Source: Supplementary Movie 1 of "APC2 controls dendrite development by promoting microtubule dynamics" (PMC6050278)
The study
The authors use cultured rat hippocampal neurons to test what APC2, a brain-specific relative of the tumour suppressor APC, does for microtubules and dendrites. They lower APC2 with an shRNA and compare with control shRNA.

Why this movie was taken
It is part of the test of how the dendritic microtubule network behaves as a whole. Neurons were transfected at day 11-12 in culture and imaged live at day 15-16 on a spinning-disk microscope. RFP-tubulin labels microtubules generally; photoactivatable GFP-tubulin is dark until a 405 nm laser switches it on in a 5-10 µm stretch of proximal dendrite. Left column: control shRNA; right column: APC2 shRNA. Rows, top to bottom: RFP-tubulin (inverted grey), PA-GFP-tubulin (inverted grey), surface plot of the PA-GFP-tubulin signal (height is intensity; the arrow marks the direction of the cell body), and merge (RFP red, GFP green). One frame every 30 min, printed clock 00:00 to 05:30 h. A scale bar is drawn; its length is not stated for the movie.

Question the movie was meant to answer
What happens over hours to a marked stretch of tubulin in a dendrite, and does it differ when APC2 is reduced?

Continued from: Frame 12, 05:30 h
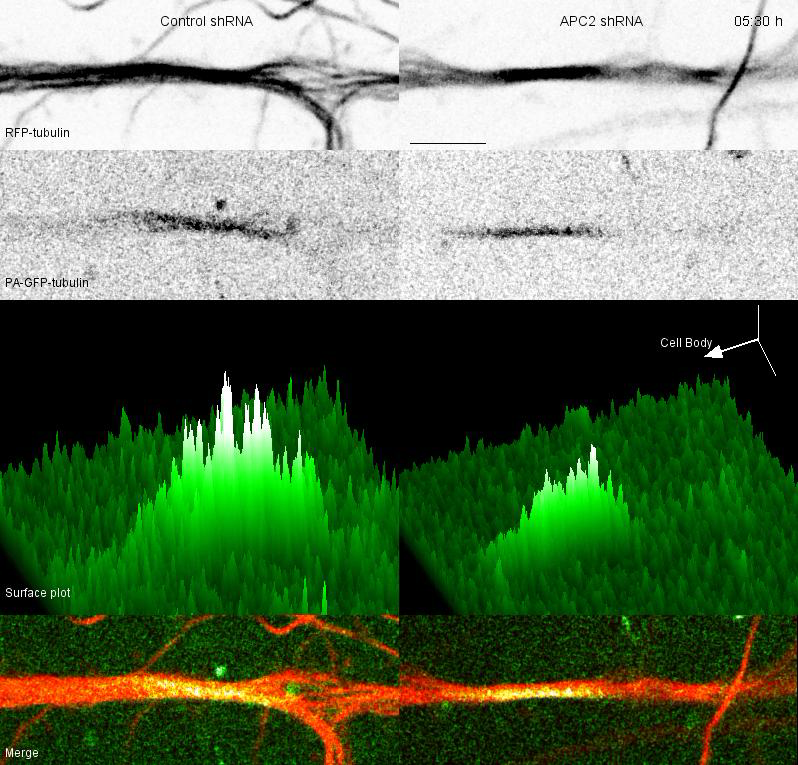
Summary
Dendrites are supported by bundled microtubules of mixed polarity. Their layout depends on subunit exchange and on forces that can slide whole polymers. The control keeps its PA-GFP-tubulin cohort anchored at the fork from 00:00 to 05:30 h. It loses about a quarter of its signal by 01:30 h and then holds nearly level until 05:00 h, so much of it is probably long-lived polymer. Around it, RFP-tubulin bundles repeatedly separate and close up sideways, and RFP-tubulin roughly doubles along the shaft while neighbouring neurites change little; newly made labelled tubulin probably keeps entering this network. A faint tail toward the cell body builds from about 02:30 h.

The APC2-depleted dendrite moves its cohort toward the cell body while the crossing neurite stays within a few hundredths of the cohort's length. Both ends advance by about 5-10% of that length in nearly every half hour to 03:30 h, apart from a pause at 02:00 h, and movement then slows to about a third of that rate. By 05:30 h the cohort has travelled about half its length. If it began 5-10 µm long, that is roughly 0.5-0.9 µm/h on average. Microtubules in much younger hippocampal neurites flow about ten times faster, at 0.15 µm/min (PMC12718633), so crosslinks or opposing forces probably resist the motors here. The cohort narrows, mostly by 02:00 h, and its signal falls below half.

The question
In the control, a marked stretch of tubulin fades partly but stays where it was made. In the APC2-depleted neuron it fades further, and its surviving polymer moves toward the cell body. The movie shows this difference clearly: compare 00:00, 01:30, 03:00 and 05:30 h. Both ends move the same way at nearly constant cohort length, so turnover alone is a poor explanation, and sliding fits best.

It answers the question about APC2 only partly. There is one neuron per condition, with different geometry and expression, and no rescue. APC2 may restrain sliding directly, or its loss may change microtubule stability, polarity or crosslinking. A direct tether is possible: in the paper's other movie, the C-terminal part of APC2 decorates microtubules in Cos7 cells, and membrane marker lines up along them once the two are linked. Neither motors nor polarity are visible here.

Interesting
The APC2-depleted cohort travels beyond where it began while the dense RFP-tubulin stretch shows no consistent shift (00:00, 05:30 h). It also narrows to a line along one side of a shaft that does not narrow (03:00 h). Perhaps only one bundle slides through a stationary array; in dendrites, stable minus-end-out microtubules are known to form bundles separate from dynamic ones (PMC5746200). I am moderately sure a subset moves, less sure of its identity. Single-microtubule motor imaging (motor-PAINT) with stable-microtubule markers could identify its polarity; acute dynein or kinesin-1 inhibition could identify the driver.

Both cohorts lose about a quarter of their signal by 01:30 h, but then the control nearly levels off while the APC2-depleted one keeps falling, to about 40% of its start (05:30 h). APC2 loss may also destabilise microtubules. Confidence is low, because focus, bleaching, display saturation and expression differ. Integrated PA-GFP-tubulin intensity in z-stacks, with bleaching controls and many cells, would test it.

The control's fork may anchor microtubules: its far end stays fixed, while density shifts toward the cell-body half and a tail forms there (05:00-05:30 h). Some weak sliding may therefore exist in the control too. Confidence is low. Activating patches at forks and in unbranched shafts, in both conditions, would separate geometry from APC2.

